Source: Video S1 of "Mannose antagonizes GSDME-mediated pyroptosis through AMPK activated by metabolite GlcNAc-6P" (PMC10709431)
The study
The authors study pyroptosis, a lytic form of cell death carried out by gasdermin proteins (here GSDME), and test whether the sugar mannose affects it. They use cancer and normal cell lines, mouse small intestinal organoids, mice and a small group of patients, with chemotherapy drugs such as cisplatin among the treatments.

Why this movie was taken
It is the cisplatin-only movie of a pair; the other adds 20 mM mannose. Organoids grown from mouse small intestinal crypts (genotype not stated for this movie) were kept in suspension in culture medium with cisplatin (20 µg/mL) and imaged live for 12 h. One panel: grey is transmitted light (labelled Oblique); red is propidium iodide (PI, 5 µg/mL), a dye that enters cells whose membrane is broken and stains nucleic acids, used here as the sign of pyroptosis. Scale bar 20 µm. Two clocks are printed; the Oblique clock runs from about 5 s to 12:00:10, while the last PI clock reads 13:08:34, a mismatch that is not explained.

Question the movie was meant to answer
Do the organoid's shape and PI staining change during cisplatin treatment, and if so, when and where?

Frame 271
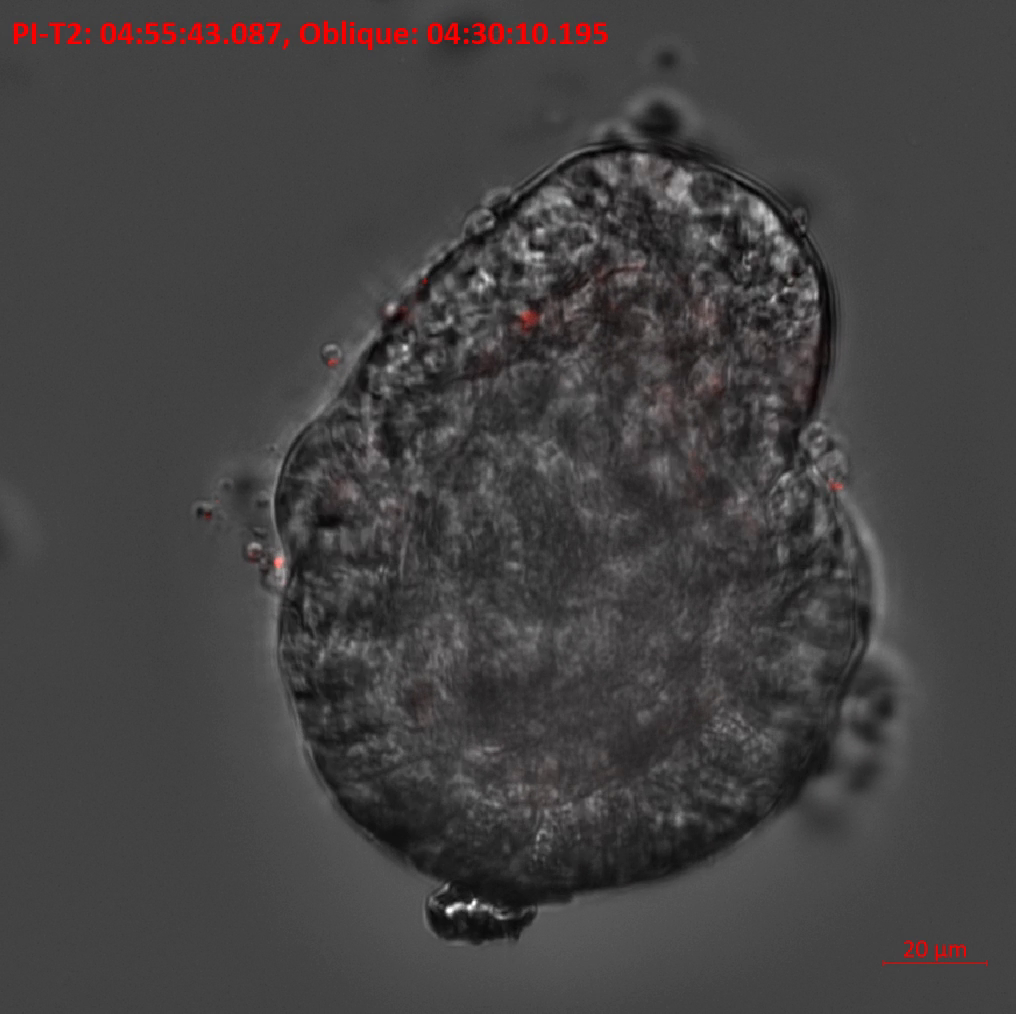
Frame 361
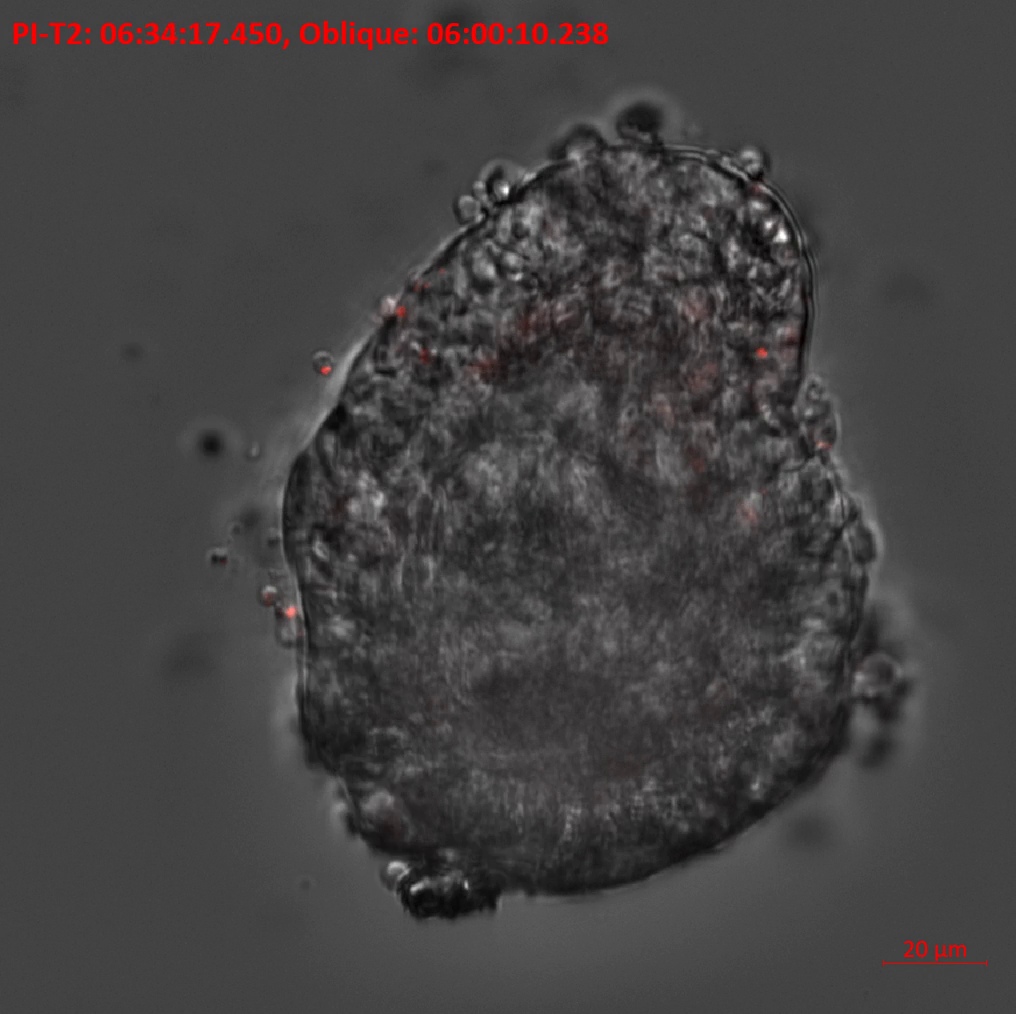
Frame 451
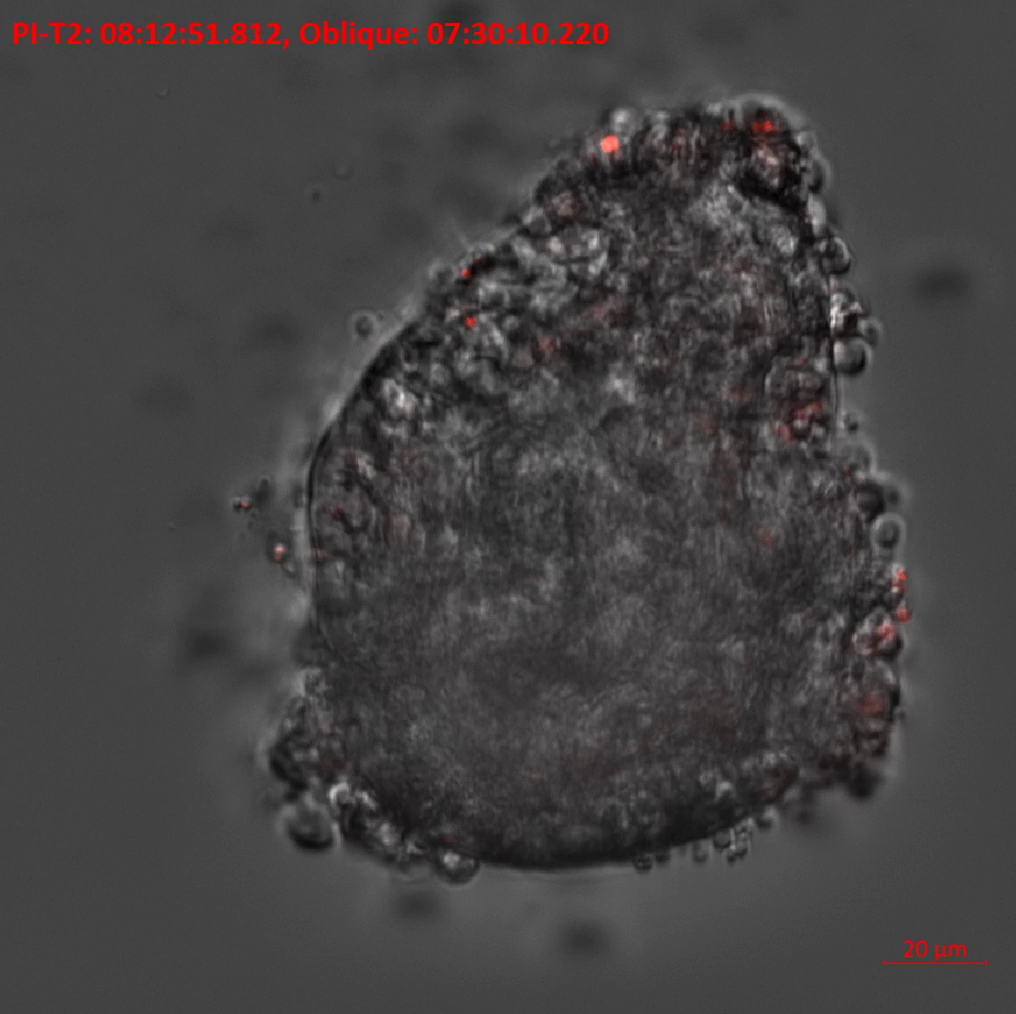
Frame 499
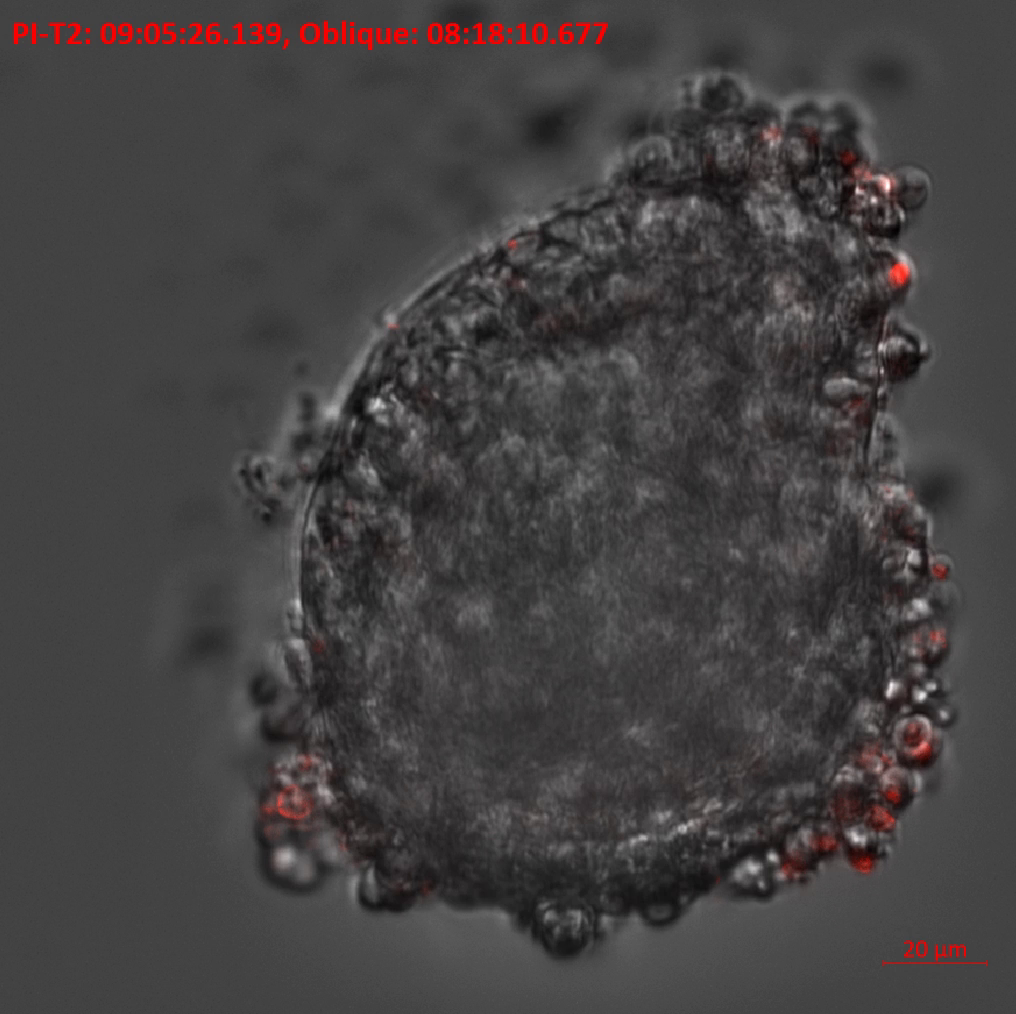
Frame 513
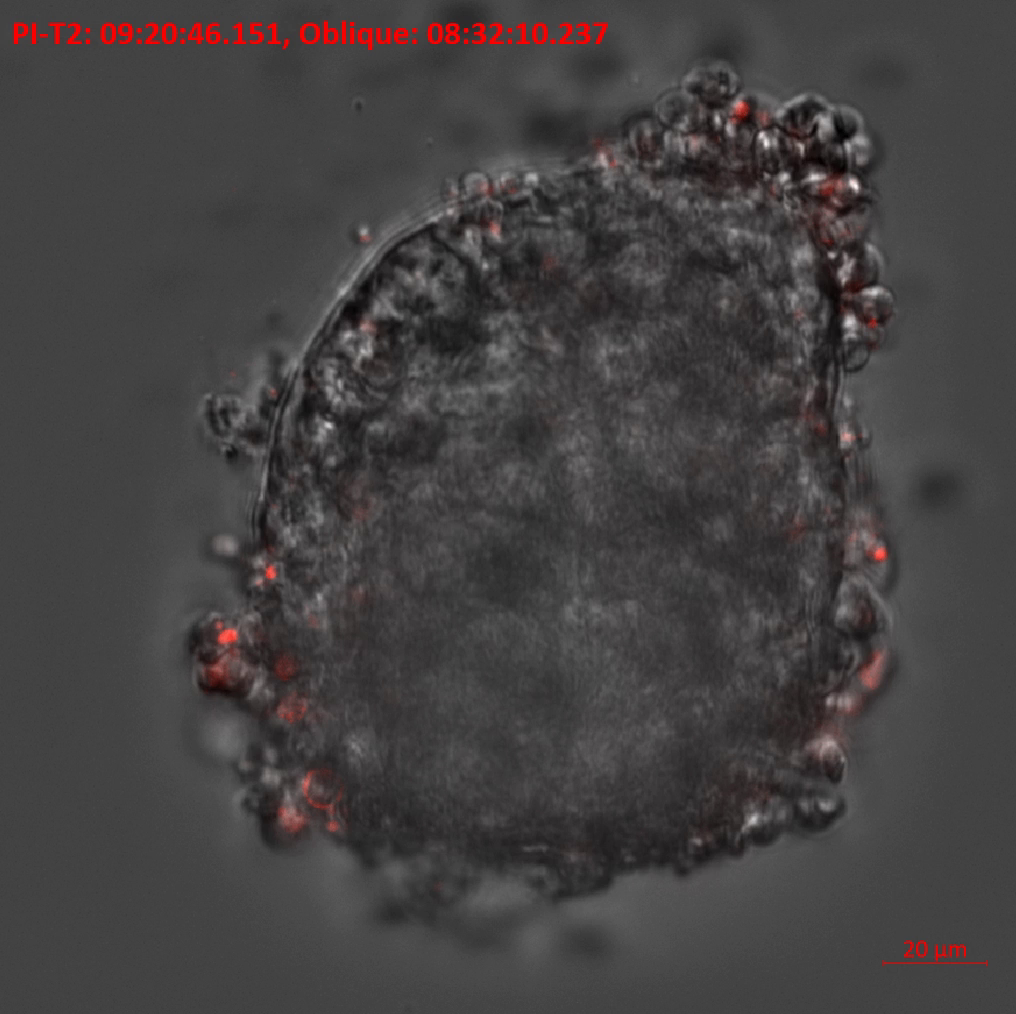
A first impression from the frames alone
Wall cells turn pale and smooth in place about two hours before that stretch of wall rounds up and takes PI. Seen: in the close-ups from about 4 h 48 min to 6 h 50 min, wall cells under a continuous edge on this flank become light, rounded and low in texture. The same stretch then turns ragged, and PI bodies sit on it by about 7 h 12 min. The notes did not describe this stage. Inference: the paling may be cytoplasmic swelling or clearing, an early injury state before membrane rupture that marks where lysis will come. If so, swelling would lead PI entry by far longer than the minutes usually expected between gasdermin pore opening and lysis, so it would more likely be loss of ion or volume control, or loosening of lateral contacts. A slow tilt that brings pale basal cell ends into focus is the main alternative.

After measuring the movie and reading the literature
Pale gut-wall cells: no proven link to death
In one cisplatin-treated mouse gut organoid, one short stretch of wall briefly showed more pale, smooth area before that side became ragged, but paling did not mark which wall later took up the death dye, and whether cells swelled or the view merely shifted could not be tested.

The first reader proposed that wall cells below the neck turn pale and smooth about two hours before the same wall rounds up and leaks. The test that would decide this, depth or volume imaging, cannot be run here: there is one plane, no volume dye and one cisplatin-only organoid.

The sequence of appearances is there. Pale patches lie under a smooth edge on the lower-right flank at about frames 285-349. The side is ragged from about 365, and PI is clear by 411-419.

A wall-wide paling is not. On the flank proper, brightness stays at 64-66 and texture does not fall. I then followed the wall by its own texture. It turned by about 10 degrees, less than I first inferred from attached dots. In 1 of 4 right-hand segments the pale area still rose from 9 to 14-16% and fell to 4% by frames 411-451, and patches were wider, about 28-34 against 18-27 pixels. These results count against my view-change reading, which I have lowered to 55%. Merging of neighbouring patches and slow noise remain possible.

Paling did not tell leaky wall from intact wall. It rose more than 1.5-fold in 2 of 4 sectors that gained PI and in 2 of 4 that did not, and eight sectors gave no correlation. These counts are small, depend on the cut-off, and the lower-right sector itself fits the proposal. The left wall also became paler before PI clusters appeared there at 513-517, but during a sudden opening of the whole organoid.

Nor were pale cells seen to leak. The lower early PI body was outside the wall line in 7 of 7 sampled frames that had PI; the upper one measured slightly inside an ambiguous line in 6 of 6. Whether the outside bodies came from the pale cells is unknown; some debris was attached from the start.

In the mannose movie, pale smooth blocks on the right side appear in 12 of 12 sampled frames without PI filling. On its left side pale area rose and PI bodies later gathered outside the edge. With mannose present, neither settles the matter.

The source passages, Figs 6, 7 and S6e do not describe paling, and S6e skips the interval. The nearest opened paper reports macrophage swelling about 13 minutes before rupture (PMC6294780).

Seen: a brief, local rise in pale area. Untested: its cause, and any link to lysis. The view-change reading is the likeliest; a true local change is possible (13%).

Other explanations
1. Real swelling or clearing of cells in that one segment, about 15%. For: 9% to 16% pale area and patch diameter up by roughly a third, then shedding on that side. Against: not bright or smooth on the wider flank; reverses; PI seen mainly on outside bodies; patch merging not excluded.
2. Loosening or early shape change of the wall before outward shedding, about 20%. For: bumps outside the edge from about frames 301-317, bulging at 365-381. Against: contacts unlabelled; no test ties it to pale cells.
3. Score noise, compression or patch merging, about 10%. For: slow noise, few independent samples; frames 1 and 11 are blocky. Against: patches are visible by eye over many frames.

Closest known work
Nearest opened: PMC6294780. Same: swelling before dye entry. Differs: macrophages, GSDMD, measured volume (up to 30-50%), about 13 min before rupture, not hours. What would be left as new is hours-long paling in gut organoid wall, and that is not established here.
PMC10709431 (source, opened): same movie; does not describe paling.
Abstract or opening only, not opened: PMC7884686 (cisplatin, GSDME, large membrane bubbles in renal tubular cells), PMC9079111 (PI on extruded dead cells in the organoid lumen; here on the outside), PMC1977577 (drug-induced death in mouse crypts).
Six searches returned no description of wall paling hours before PI in the titles and openings shown.

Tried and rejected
Wall brightness and texture maps: no paling step on the flank. My first claim that rotation of about 25 deg accounts for the shift between sectors: rejected as too strong, since texture tracking gives about 10 deg and leaves a residual rise. Debris sharpness as proof of refocusing: not reliable, two boxes disagree in part. Sector prediction of PI: none found, n = 8 and cut-off dependent. Left wall: pale area rises to 7.4% at frames 411-451 and 8.2% at 481-513, and PI clusters appear there at 513-517. This is a sequence in favour of the first reader, but it coincides with sudden whole-organoid opening and view change, and the wall had been pale at 3-4% from the start. S2 scores: left and lower-left pale area also rises (0.1-0.2% to 4-5%, and to 7.5%) and PI outside that wall increases by frame 665; PI there is mostly on bodies outside the edge, so sector PI is not a clean measure of wall leak. Whole-wall pale area in S2 is steady, 1.7, 1.4, 2.2, 2.2%.

